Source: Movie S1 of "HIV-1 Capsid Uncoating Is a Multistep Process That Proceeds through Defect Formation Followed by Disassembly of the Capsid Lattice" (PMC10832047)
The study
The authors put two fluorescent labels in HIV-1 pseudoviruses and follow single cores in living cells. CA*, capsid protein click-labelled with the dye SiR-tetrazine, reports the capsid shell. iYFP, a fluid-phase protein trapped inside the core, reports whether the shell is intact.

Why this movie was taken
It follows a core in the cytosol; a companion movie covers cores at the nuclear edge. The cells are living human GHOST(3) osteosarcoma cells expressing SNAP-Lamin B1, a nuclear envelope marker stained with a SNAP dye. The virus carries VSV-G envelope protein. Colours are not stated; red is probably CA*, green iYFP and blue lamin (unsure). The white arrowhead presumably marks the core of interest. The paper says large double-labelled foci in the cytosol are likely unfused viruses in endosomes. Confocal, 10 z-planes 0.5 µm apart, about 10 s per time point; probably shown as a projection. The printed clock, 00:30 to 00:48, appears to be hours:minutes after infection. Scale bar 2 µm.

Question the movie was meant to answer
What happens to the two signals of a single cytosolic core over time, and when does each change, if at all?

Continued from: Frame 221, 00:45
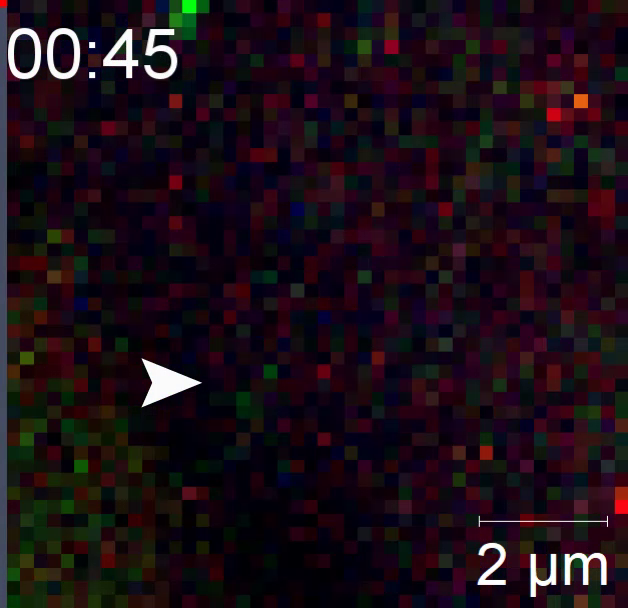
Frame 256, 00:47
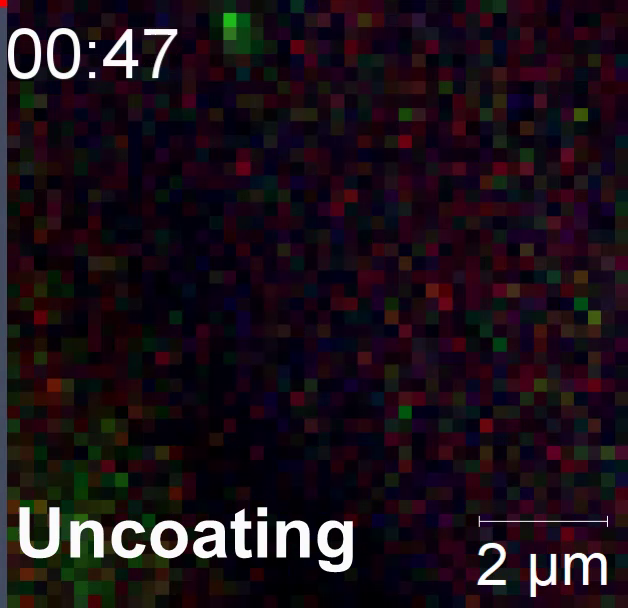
The core has very probably uncoated: CA* does not return ahead of the arrowhead as a lasting spot through 00:47, whereas earlier flicker recovered, and the authors caption this stage "Uncoating". Faint specks appear within about 0.6 µm of the place around 00:46, once with iYFP-channel signal beside them, but they are far weaker than the core was, no stronger than the strongest noise, and gone at the next time point. With iYFP lost around 00:41 and CA* gone by about 00:45, the shell breached first and its lattice disappeared three to four minutes later, probably because an opened lattice is unstable and sheds its subunits into the cytosol.

A compact CA*-rich spot about 6 µm away persists throughout, drifting by well under 1 µm. This argues against general bleaching, and makes it an unlikely runaway core. Exit from the imaged depth, or a remnant too small to detect, remains possible.

No lamin rim is evident, so the genome has probably been exposed in the cytosol. In other work, viral DNA freed from capsids is detected inside nuclei and not in the cytoplasm (PMC8169111), and early complete uncoating in the cytoplasm is thought not to lead to infection (PMC7693591), so this core was probably a dead end, although its infectivity is not tested here.

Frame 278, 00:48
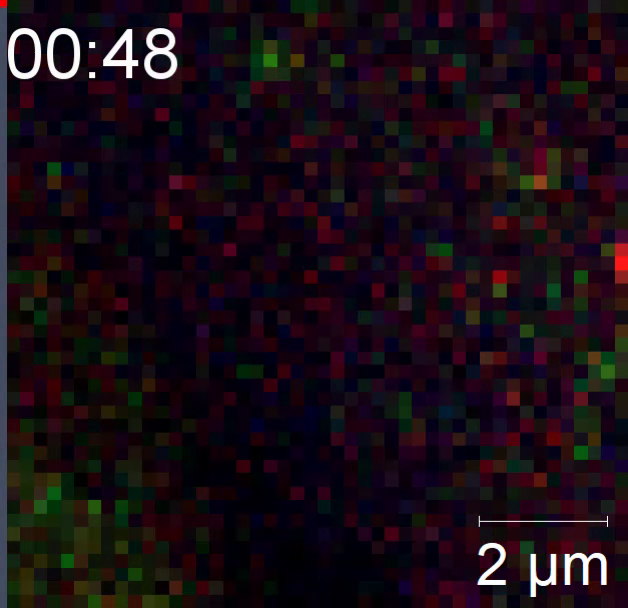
The core stays uncoated: over the last minute, neither its CA* nor its iYFP returns as a persistent spot where it faded, although with the arrowhead gone the place is less exact. About three minutes of absence makes flicker very unlikely. The movie's sequence therefore stands: iYFP lost in about one time step near 00:41, then CA* fading over tens of seconds by 00:45, so the shell breached before its lattice came apart.

The distant CA*-rich particle remains compact while drifting roughly 0.8 µm and dims only at the end, within its earlier flicker. Its persistence again argues that bleaching did not erase the core.

A bright double-labelled focus appears in the haze for one time point, then is gone. Because it carries iYFP, it is probably an endosome with unfused virus rather than the opened core. On the opposite side, iYFP-rich foci come and go, probably also endosomes; their weak CA* may reflect poor click-labelling or motion between exposures.

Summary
An HIV-1 core is a capsid shell that shelters the genome during reverse transcription and must eventually open. Here one small cytosolic core held CA* (shell) and iYFP (trapped cargo) together from 00:30 to 00:41. It flickered reversibly and alternated pauses with slow creep, near 0.01 µm/s. Around 00:41 its iYFP fell to less than half in one 10 s step and was at background within the next few, while CA* stayed compact and equally bright, as expected if the shell breaches without falling apart. CA* persisted into 00:44, then faded over roughly a minute and was gone by about 00:45. Neither label returned as a persistent spot through 00:48, so the lattice probably disassembled in the cytosol. Larger double-labelled foci, probably endosomes with unfused virus, moved faster without carrying the core. The study's companion movies show the same order, iYFP first and CA* second, and confirm which signal is which.

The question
The movie answers this clearly for the order of events and partly for their cause. The core keeps both labels from 00:30 to 00:41. It loses iYFP near 00:41, where the captioned frame shows CA* with only a trace of iYFP, and iYFP stays absent at 00:42–00:43. CA* fades between 00:44 and 00:45, about three to four minutes after the iYFP loss, and stays absent apart from noise-level specks. Breach followed by lattice loss is the best reading. Bleaching is less likely: iYFP had declined by only about a quarter in the preceding ten minutes and then fell abruptly, and the core's CA* held steady to 00:43 while the haze in its channel lost about two thirds of its brightness. Other particles also kept each signal. Bleaching of so few molecules is not excluded, and neither is departure from the imaged depth. This is one core with a dim signal.

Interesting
1. The opened lattice kept its CA* for over two minutes, then vanished within about a minute. In purified cores, disassembly starts soon after opening, with a half-life of about 70 to 100 s (PMC6039174), so something in the cell may delay it, or one core may simply be slow. It may tolerate a local defect before collapsing. Confidence is moderate for the delay and low for the mechanism. Compare many cores with stability mutants (E45A, K203A) or lenacapavir.

2. The core crept slowly before and after iYFP loss, independently of most nearby endosomes. Its largest move began just after an iYFP-rich particle overlapped it around 00:39, which may be chance. Shifting cytoplasm or cytoskeleton may carry it, or it may diffuse in a confined space. The slow motion is fairly sure; its cause is not. Image faster, with labelled microtubules and actin, with and without nocodazole or latrunculin.

3. Fusion was never seen. The 00:41 loss could instead be late fusion of a virion whose core was already leaky, releasing all its iYFP at once; one earlier study found little content marker trapped in mature capsids (PMC3739801). Against this, the starting signal was dim, CA* did not drop with iYFP as free capsid protein escaped, and cores already inside nuclei in the companion movies still carry iYFP. I consider it possible but less likely. Add a viral membrane marker, or block endosomal acidification at 30 minutes: a breach after fusion should persist, whereas late fusion should stop.

